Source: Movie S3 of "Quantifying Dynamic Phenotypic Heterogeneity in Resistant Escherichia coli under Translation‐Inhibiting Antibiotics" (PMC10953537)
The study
The authors follow single cells of a chloramphenicol-resistant Escherichia coli K-12 strain by time-lapse microscopy at several chloramphenicol (Cm) concentrations, and measure growth rate (cell cycle time), cspC expression (a YFP fusion) and cell area. The strain, cspC-YFP(::cat), carries a gene for chloramphenicol acetyltransferase, an enzyme that inactivates Cm.

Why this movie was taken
It is one of the real-time recordings of a single field in 0.9 mM Cm, just below the stated minimum inhibitory concentration of 1.0 mM. This is the bright-field channel, one panel in greyscale, so YFP is not shown. Cells are held on an agarose pad in a flow chamber at 37 °C, with M9 medium containing Cm supplied continuously, and viewed with a 100× oil objective. The paper states one image every 12 min for 30–35 h for such recordings; this file has 30 frames, and whether they are consecutive 12-min images is not stated. No clock or scale bar is printed.

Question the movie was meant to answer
What do individual cells do over time in 0.9 mM Cm, in terms of growth, division and cell integrity?

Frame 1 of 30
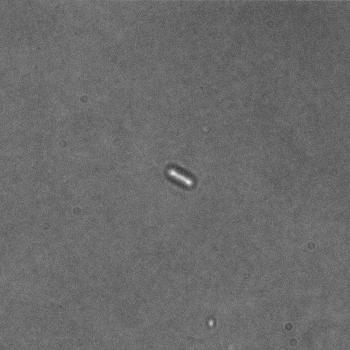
A single E. coli founder cell lies alone on the agarose, so any cells that later surround it should be its own descendants. Its growth depends on ribosomes: they make the enzymes that build the envelope and the division proteins, such as FtsZ, that split the rod at mid-cell. Chloramphenicol diffuses in and binds the 50S subunit at the peptidyl transferase centre, stalling peptide elongation. The cell's acetyltransferase (CAT) uses acetyl-CoA to acetylate the drug, which then can no longer bind. CAT must itself be translated, so resistance feeds back on itself: a cell with enough enzyme keeps its internal drug low and makes more, while one that falls behind may become trapped in arrest. At 0.9 mM, just under the MIC, influx and inactivation are probably finely balanced, and relatives could meet different fates.

At present the founder is an intact, straight rod with smooth, rounded poles and no bulge or filamentation. Its dense cytoplasm refracts light strongly along its whole length, which argues against lysis. The interior is slightly brighter toward the poles, but the outline shows no clear constriction, so division is not evident. One image cannot tell whether it is growing or stalled, nor how long the drug has acted.

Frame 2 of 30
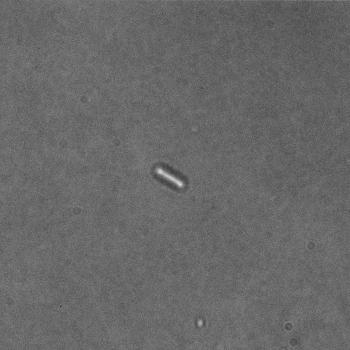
The founder is growing, so it is translating protein in 0.9 mM Cm. Its rod is roughly a fifth longer than before, at about the same width, and one image could not have shown this. That pattern fits normal elongation, in which MreB-guided synthases (RodA–PBP2) insert new peptidoglycan along the side wall while the poles stay inert. The new wall must be matched by new cytoplasm and membrane, which a fully blocked ribosome pool could not sustain for long. CAT is therefore probably inactivating Cm about as fast as it enters, leaving enough ribosomes free. Slight swelling or a focus change could add to the apparent length, but neither readily explains lengthening without widening.

No constriction is visible at mid-cell, so the founder has not begun visible division. The cell has shifted along with specks on the pad, which indicates stage or pad drift rather than swimming. The frame interval is unknown, so I can't give a growth rate.

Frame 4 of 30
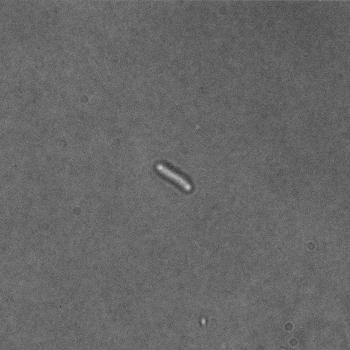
The founder keeps elongating, with no sign that translation is giving out. Its rod is now roughly a quarter to a third longer than in the last note, and the gain is spread over both steps rather than coming as one jump. This sustained growth weakens the idea that the earlier lengthening was only swelling or a focus change. It also suggests that CAT is holding internal Cm low enough for protein synthesis to keep pace with the expanding envelope. If the images are 12 min apart, the cell would double in length in about an hour, but that interval is unconfirmed.

The interior looks broader and duller between its bright ends, but the focus has also changed, so this is not evidence of lost cytoplasm. The outline remains intact, with a slight bend toward one pole, perhaps where adhesion to the pad resists lengthening. No constriction is visible; an FtsZ ring could already be assembling at mid-cell, since it forms before the envelope narrows, but unlabelled bright field cannot show it.

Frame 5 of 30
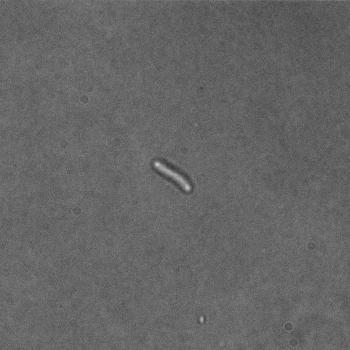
The founder is still adding envelope without dividing, so translation continues to support its growth. Its rod is roughly a tenth longer at unchanged width, close to the pace of earlier steps. That brings it to about 1.7 times its starting length, with no lag yet that would suggest internal Cm is overtaking CAT.

The slight bend has become a clear curve near one pole. Against the drifting pad, that pole has moved more than the other, as expected if part of the cell sticks to the agarose while new side wall pushes the freer end outward. Uneven peptidoglycan insertion could also curve the rod, and one view cannot separate the two. The smooth curve and continuous outline argue against a local bulge or wall failure.

Mid-cell still shows no constriction. A newborn cell would divide near twice its birth length, but this cell's birth was not seen, so division cannot yet be called delayed.

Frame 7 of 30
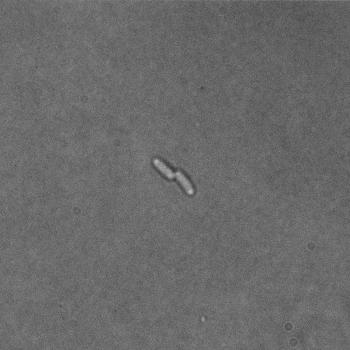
The founder is dividing into two daughters of about equal length. A deep notch cut the rod at its middle one frame after no constriction was visible, and by now the halves have swung out of line, each with a rounded new pole. A sideways shift at the joint suggests that septation is complete or nearly so and that amidases are splitting the shared wall, though bright field cannot show whether the cytoplasms are sealed. The FtsZ ring had probably assembled before the notch appeared, placed centrally by the Min system and nucleoid occlusion; focus may also have hidden an earlier shallow groove.

Combined length is a little under a fifth greater than in the last note, roughly twice the starting length, so division came without obvious delay or filamentation. At 0.9 mM Cm, translation therefore supports division as well as elongation. Each daughter should inherit about half the CAT, leaving its concentration similar, so any difference in fate would probably have to develop later.

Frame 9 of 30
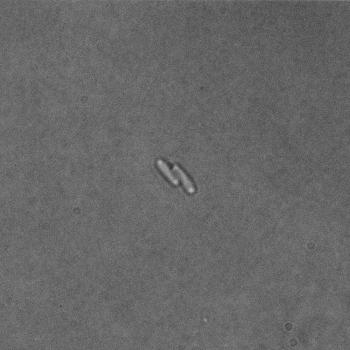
Both daughters are now separate cells and are growing at similar rates, so translation survived the division in each. Each rod is roughly a fifth longer than two frames ago at about the same width, close to the founder's pace. This fits the expectation that they inherited similar CAT concentrations, and neither shows a lag suggesting that Cm is gaining on the enzyme.

The new poles have slid past each other, so the cells lie side by side along nearly half their length. This settles the earlier doubt: the shared wall has been split, because joined cells could not slide this way. The old poles have drawn nearly a tenth closer together although both cells lengthened, so the growth went inward, into the overlap, and the pair also folded up end to end. In other E. coli microcolonies, old poles adhere more strongly than new ones, and the resulting tension makes daughters rearrange (PMC5856753); adhesion to agar can also pull newly divided cells back alongside each other (PMC2818839). Growth between fixed anchors would not shorten the pair, so a pull of the second kind probably contributes here, perhaps with confinement under agarose. Both outlines are intact, with no new constriction.

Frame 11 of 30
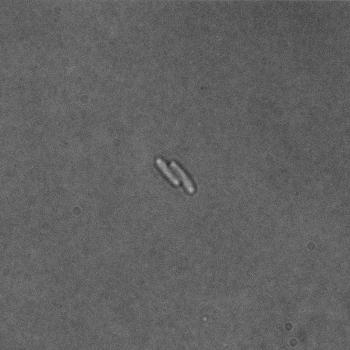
Both daughters are still elongating, so translation continues in each, but they now grow more slowly and no longer equally. Over these two frames the curved daughter gained about an eighth of its length and its straighter sister less than a tenth, nearly all of it in the first step, against about a fifth each in the previous two frames. Internal Cm may be starting to gain on CAT, leaving fewer ribosomes free for envelope and cytoplasm synthesis, and perhaps doing so first in the shorter cell. The differences are only a few times the measurement error, however, and ordinary growth variation could contribute; in other E. coli, division itself produces sisters with different elongation rates (PMC11578582). I read this as a probable slowdown of both, earlier in one.

The curved daughter is now about an eighth longer than its sister, which is still too little to claim different fates.

The new poles have slid further past each other, so the sisters overlap along more than half their length. Their old poles hardly separate, so the added length still goes mostly inward. Neither cell shows constriction, bulging or loss of contrast that would suggest lysis.

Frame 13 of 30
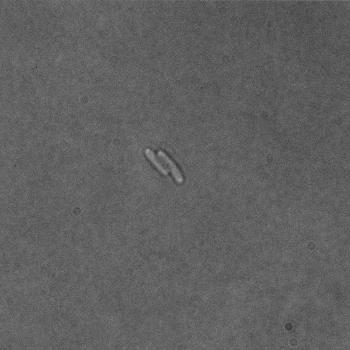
Elongation has stopped in the shorter daughter and ends during this interval in its curved sister, which strengthens the earlier suspicion of a slowdown. Over these two frames the shorter rod gained nothing beyond measurement error, while the curved one gained about a twentieth, all in the first step; by the second step neither grew. The founder gained several times more over a similar number of frames.

The likeliest reading is that Cm is now outpacing CAT. More ribosomes stall, less CAT is made, and internal drug rises further, while the supply of wall, membrane and cytoplasm falls away together. The sisters stop within about two frames of each other, so they may share an inherited state or a change in local drug, nutrients or temperature. They do not stop at the same moment, though, and the curved one ends about a sixth longer, as expected if each cell crosses its own threshold. These frames cannot separate those causes, or distinguish a pause from lasting arrest.

Both outlines remain intact, without bulging or constriction. Intact but stalled cells fit Cm's known bacteriostatic action, and the duller interiors may only reflect focus. The pair shifted abruptly with its arrangement preserved, which suggests movement of the pad or stage rather than growth or swimming.

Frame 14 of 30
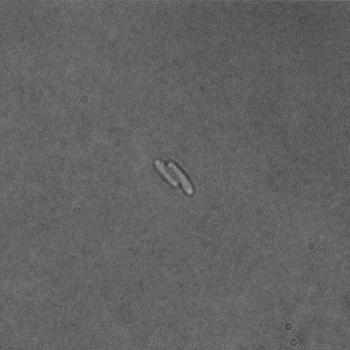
Neither daughter grew measurably over this step, so the near-stop in elongation continues. Each rod has the same length as before to within a few per cent, and the sisters' overlap and the distance between their old poles are unchanged. With the old poles no longer moving apart and the new poles no longer sliding, there is no sign of wall insertion in either cell. This adds weight to a shared translation shortage, probably from Cm outpacing CAT, but one step cannot tell a pause from lasting arrest, and a nutrient or temperature change remains possible.

Both envelopes still look intact, with no bulge or constriction, so the cells have stalled without lysing. The brighter poles and sharper interiors probably reflect refocusing rather than recovery.

The pair moved together without rotating, while the out-of-focus specks stayed put. Those specks may lie in the optical path, so they cannot separate stage drift from the pair slipping on the pad, but a rigid shift is not growth.

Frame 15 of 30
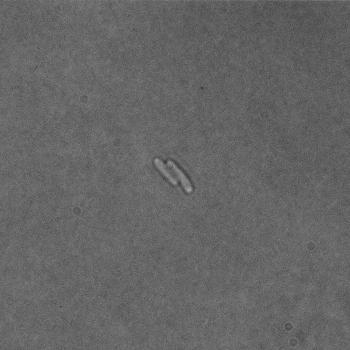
Neither daughter shows measurable growth over this step, so the shared stall continues. Each rod keeps its length to within a few per cent, and the distance between the old poles is unchanged. The shorter cell may look slightly longer, but the change is no larger than the blur at its ends, and the sisters' overlap has not clearly increased, so it is not evidence of recovery.

The persistence makes a brief growth fluctuation less likely and fits ribosomes held back by Cm, although CAT activity and internal drug are not visible here. A stalled cell can still acetylate Cm with the enzyme it already has, so recovery remains possible if inactivation again overtakes influx.

The longer daughter looks faintly narrower near its middle, but its sister's edge and the focus change confuse that outline, so I would not call it a constriction. Both cells stay refractile and unbroken, with no sign of lysis.

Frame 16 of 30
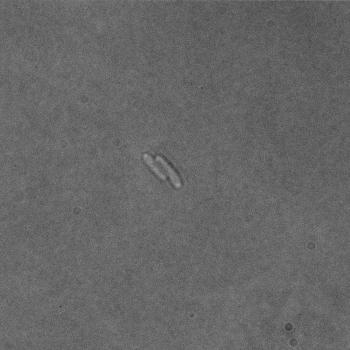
Neither daughter grew measurably over this step, so the shared stall goes on. Each rod keeps its length to within a few per cent, and the old poles stay the same distance apart, so neither cell shows net side-wall extension. The shorter cell's possible lengthening in the last note has not continued, which leaves no sign of recovery. The longer daughter's faint mid-cell narrowing has not deepened into a notch, and its outline now looks smoother, so it was probably an effect of focus and the neighbouring edge rather than early septation.

Growth and division are therefore both held, as expected if Cm leaves too few free ribosomes to supply wall enzymes and division proteins together. Both cells remain refractile and unbroken, so the arrest is still bacteriostatic in appearance, though intact outlines do not prove viability. The pair shifted again with its arrangement preserved, which is not growth.

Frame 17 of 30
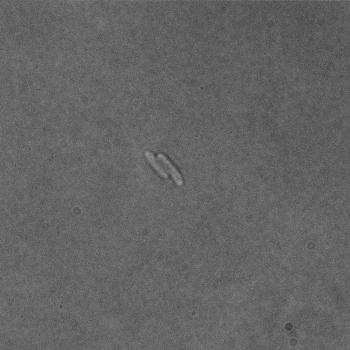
Neither daughter grew measurably over this step, so both remain stalled. Each rod keeps its length to within a few per cent, with any apparent shortening no larger than the blur at its ends, and the sisters' overlap and old-pole spacing are unchanged. Neither cell has resumed net wall extension or begun a visible constriction.

The stall has now lasted through several successive frames in both sisters, which makes sustained translation shortage more likely than a brief fluctuation, probably with CAT unable to lower internal Cm enough to restore its own synthesis. A shared nutrient or temperature change would look the same here, and recovery is not excluded.

The longer daughter's old pole now shows faint banding, but this is as fine as the image noise and its outline is unbroken, so it is not evidence of septation or damage. Both cells still refract light along their length, as expected if they retain their cytoplasm, so growth has stopped without visible lysis.

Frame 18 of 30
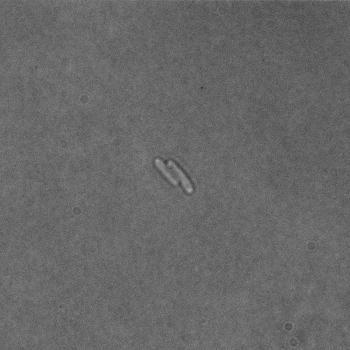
Both daughters remain stalled: neither grew measurably over this step. Each rod keeps its length to within a few per cent, and the sisters' overlap and old-pole spacing are unchanged, so there is still no net wall extension and no constriction. This fits continued shortage of free ribosomes, with CAT probably still unable to bring internal Cm down far enough to restart growth, but it does not exclude a shared nutrient or temperature cause or show that the arrest is permanent.

The faint banding at the longer daughter's old pole has gone, which supports reading it as noise. Its new pole now shows a small round spot facing the sister. This could be a speck, a focus effect or a local change at the pole, and one frame cannot tell; the cell has neither lost length nor faded, so there is no sign of leakage or lysis. The pair shifted again as a rigid unit, which is not growth.

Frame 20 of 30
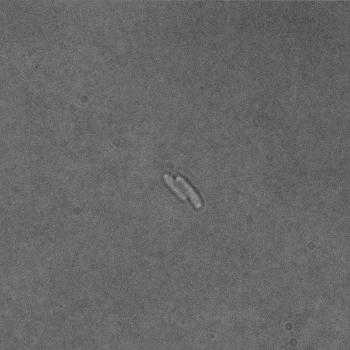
Both daughters remain stalled. Neither grew measurably over these two frames: each rod keeps its length to within a few per cent, and the sisters' overlap and old-pole spacing are unchanged. There is still no net wall extension and no constriction, which fits ribosomes kept short by Cm, although a shared nutrient or temperature cause remains possible.

The round spot at the longer daughter's new pole gave way to a small hook with a dark notch facing its sister, then faded, and that pole again looks rounded. A feature that changes form from frame to frame and then disappears with a change of focus is more likely edge contrast between the two cells, or a small irregularity seen only at some focal depths, than spreading damage to the pole.

The shorter daughter now looks slightly narrower and more uneven along its side, but focus changed over the same step, so this is not evidence of shrinkage or lost cytoplasm. Both cells remain refractile with unbroken outlines, so growth has stopped without visible lysis; whether they could recover is not shown. The pair's latest shift kept its arrangement, so it is not growth.

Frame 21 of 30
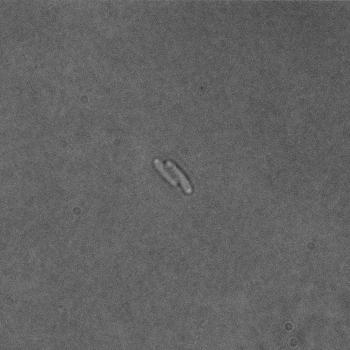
Both daughters remain stalled, with no measurable growth over this step. Each rod keeps its length to within a few per cent, and the spacing between the sisters' old poles is unchanged, so neither cell shows net wall extension. No constriction has appeared, so division is still held as well. This is what a continuing shortage of drug-free ribosomes would produce, though a shared nutrient or temperature cause still fits, and lasting arrest is not proven.

The shorter daughter still looks slim toward its new pole, where it borders its sister, but it has not clearly narrowed further. That gives no support for progressive shrinkage or loss of cytoplasm, and overlapping edge contrast between the cells could account for its shape. Both cells remain refractile with unbroken outlines, so there is still no visible lysis. The pair moved again as a rigid unit, which is neither growth nor swimming.

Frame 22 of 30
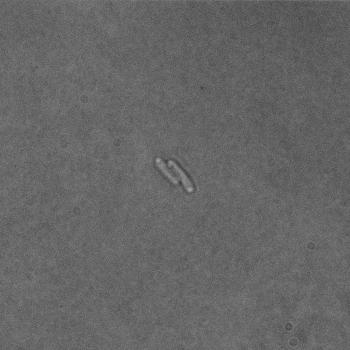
Both daughters remain stalled, with no measurable growth over this step. Each rod keeps its length to within a few per cent, and their old poles stay the same distance apart, so neither cell shows net wall extension, and no constriction has appeared. Translation probably remains too limited by Cm to restart growth, although a shared nutrient or temperature cause would look the same.

The longer daughter now looks slimmer toward its new pole, with a small hook-like feature on the side facing its sister, close to where the spot and hook appeared in frames 18 and 19. A recurring feature could be a real local change in the envelope or cytoplasm at that pole. Focus and overlapping edge contrast could still produce it, and the cell has neither shortened nor faded. The shorter daughter's side looks no thinner than before, which again argues against progressive shrinkage. Both cells remain refractile, without visible lysis.

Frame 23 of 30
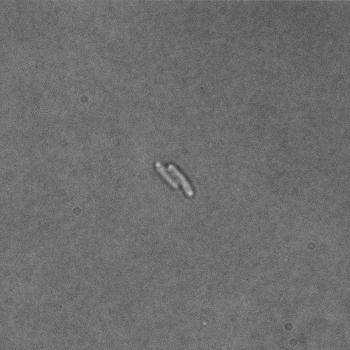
Both daughters remain stalled. Neither grew measurably over this step: each rod keeps its length to within a few per cent, and the sisters' overlap and old-pole spacing are unchanged. There is still no net wall extension and no constriction, as expected if Cm keeps too few ribosomes free, though a shared nutrient or temperature cause is not excluded.

The hook at the longer daughter's new pole has softened into a blunt, slightly lopsided end. A feature that comes and goes with focus is more likely edge contrast between the neighbouring cells than progressive damage, although a small fixed irregularity in that pole could also show up only at some focal depths. Both old poles look brighter and the surrounding dark edges are stronger, but this accompanies refocusing and is not evidence of new cytoplasm or recovery. Both cells still refract light along their length, so neither shows visible lysis.

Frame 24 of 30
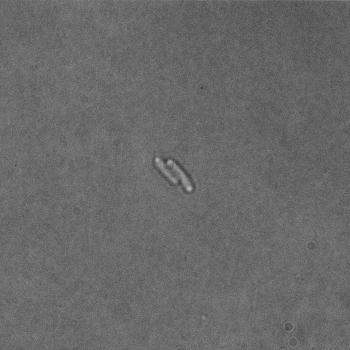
Both daughters remain stalled, with no measurable growth over this step. Each rod keeps its length to within a few per cent and the sisters' old poles are no further apart, so neither shows net wall extension, and no constriction has appeared. CAT is probably still failing to free enough ribosomes from Cm to restart growth, although a shared nutrient or temperature cause remains possible.

The longer daughter's new pole again shows a rounded, knob-like end with a dark patch on the side facing its sister, where the spot and hook appeared in frames 18, 19 and 22. Its return at the same place fits a small fixed irregularity in that pole, or a particle beside it, seen only at some focal depths, but edge contrast between the cells could also return with focus. It has not grown steadily, and the cell has neither shortened nor lost its contrast, so progressive damage is not supported. Both cells remain refractile, without visible lysis.

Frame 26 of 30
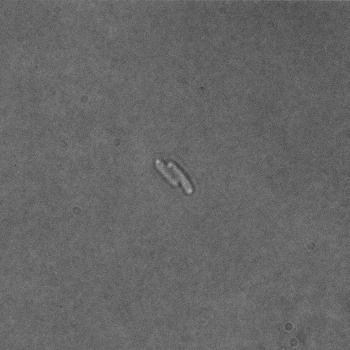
Both daughters remain stalled, with no measurable growth over these two frames. Each rod keeps its length to within a few per cent and the sisters' old poles are no further apart, so neither cell shows net wall extension, and no constriction has appeared. Translation is probably still too limited by Cm to restart growth, although a shared nutrient or temperature cause remains possible.

The knob at the longer daughter's new pole persisted for one more frame, then became smaller and less distinct. The poles dimmed and the shorter daughter looked broader in that same step, when specks away from the cells also changed their contrast. Focus therefore explains all three better than pole repair, swelling or loss of cytoplasm, and the knob still fits a small fixed irregularity or adjacent particle visible only at some focal depths. Both cells remain refractile with unbroken outlines, so the stall continues without visible lysis, though viability is not shown.

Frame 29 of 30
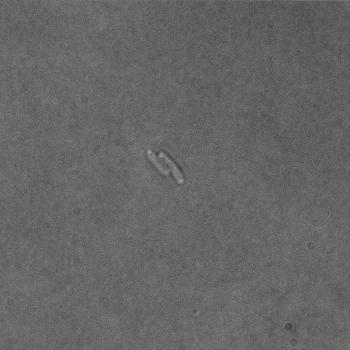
Both daughters remain stalled, with no measurable growth over these three frames. Each rod keeps its length to within a few per cent and the sisters' old poles are no further apart, so there is still no net wall extension. The stall has now lasted about 16 frames, whereas the founder roughly doubled in six, so at its pace each daughter could have doubled more than twice. That makes a brief pause unlikely and fits a self-sustaining shortage, in which Cm limits the synthesis of the CAT needed to remove it. A shared nutrient or temperature cause, or later recovery, is not excluded.

The longer daughter now looks slimmer toward its new pole, with a shallow dent facing its sister. This appears only in the last step, when the specks also changed contrast, so it is not evidence of constriction or shrinkage. Both cells look fainter for the same reason, but their outlines remain unbroken, without visible lysis. The pair's shift kept its arrangement, so it is not growth.

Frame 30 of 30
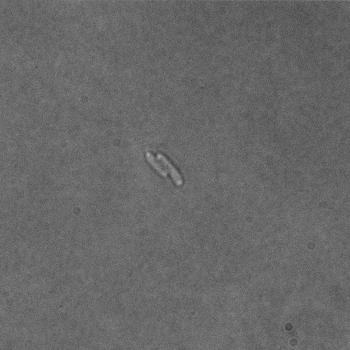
Both daughters end the movie stalled but intact. Neither lengthened over this last step: the longer rod is unchanged, the old poles are no further apart, and no constriction has appeared. The shorter daughter looks up to about a twentieth shorter in this one frame, but its old pole changed contrast as focus changed, so this is not evidence of shrinkage. The dent near the longer daughter's new pole has largely filled out at the same time, so it was not early septation or loss of cytoplasm. Both cells remain refractile with unbroken outlines, without visible lysis.

The lineage therefore grew, divided once, then slowed and stopped in both sisters, the curved one slightly later. A likely explanation is that Cm overtook CAT, and falling translation then limited replacement of the enzyme. Earlier I took the founder's growth to mean CAT was balancing 0.9 mM Cm; it may instead reflect drug still entering the pad or cell, since the exposure time is unknown. Without the YFP signal, internal drug or a washout, this movie cannot establish the cause or tell reversible arrest from death.

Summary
The cells' growth depends on a balance: chloramphenicol blocks ribosomes, CAT acetylates the drug, and CAT must itself be translated. Times are frame numbers, since the interval is unconfirmed. At 12 min per frame the movie would span about 5.8 h, but if its 30 frames sample the stated 30–35 h, each step is about an hour, which better suits growth just below the MIC.

The founder elongated from frame 1 to about twice its starting length by frame 7, at steady width. A mid-cell constriction appeared at frame 6, and the halves were clearly separate by frame 9. Both daughters grew at first; their new poles slid past each other while their old poles drew slightly closer. Growth slowed by frame 11. The straighter daughter stopped at about frames 10–11 and the curved one at about frame 12. From then to frame 30 neither cell grew measurably, constricted, swelled or lysed.

CAT probably lost ground to the drug, and falling translation then limited its replacement. That is inference, because neither CAT nor the drug is visible. The loop could hold an arrest, but what started it is unknown.

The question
The movie answers this partly. In this lineage, a cell in 0.9 mM Cm can elongate and divide once (frames 1–9), and its daughters then slow and stay arrested through frame 30 without a second division. The authors' caption calls the cells dormant; strictly, dormancy begins only after this division. Both cells stay refractile and unbroken, without visible lysis. Another field at 0.9 mM (Movie 1) is a useful comparison: its founder lengthened only slightly faster at first, yet its descendants kept dividing into dozens of cells over the same number of frames. Arrest is therefore not inevitable at this dose, and the first growth phase hardly predicted it. Models of resistance coupled to metabolism likewise explain how recovered and arrested cells coexist (PMC10988634). One field of each kind cannot show how common either fate is. Growth rate in hours is unanswered, reversible arrest cannot be told from death, and Cm is not proved the cause.

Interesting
First, arrest came only after one doubling and division. In the companion YFP recording (Movie 4), which shares this pair's movements, total CspC-YFP roughly doubled between frames 1–4 and 6–8, then showed no upward trend to frame 30, although the daughters lengthened by about a third after frame 7. Net accumulation of this protein may have ended before elongation did. Confidence is moderate to low: the signal is noisy and display-scaled, bleaching is possible, and three extra frames at the end read higher. Time the drug switch with a tracer dye, and follow a CAT fusion in many lineages.

Second, the sisters ended unequal. Between frames 9 and 16 the curved daughter gained nearly a fifth and its sister under a tenth. The lengths are fairly certain; the cause is not. The curved half had about 1.1–1.3 times more YFP around division, which would fit a larger share of protein but could also be tilt or focus. Segment fluorescent membranes and compare CAT in sister pairs.

Third, the curved daughter's new pole intermittently showed a small irregularity (frames 18, 19, 22, 24). Confidence is low: it could be an envelope defect, dense cytoplasm, an adjacent particle, or only edge contrast and image noise. Focal stacks with membrane dye and an aggregate marker would distinguish these.

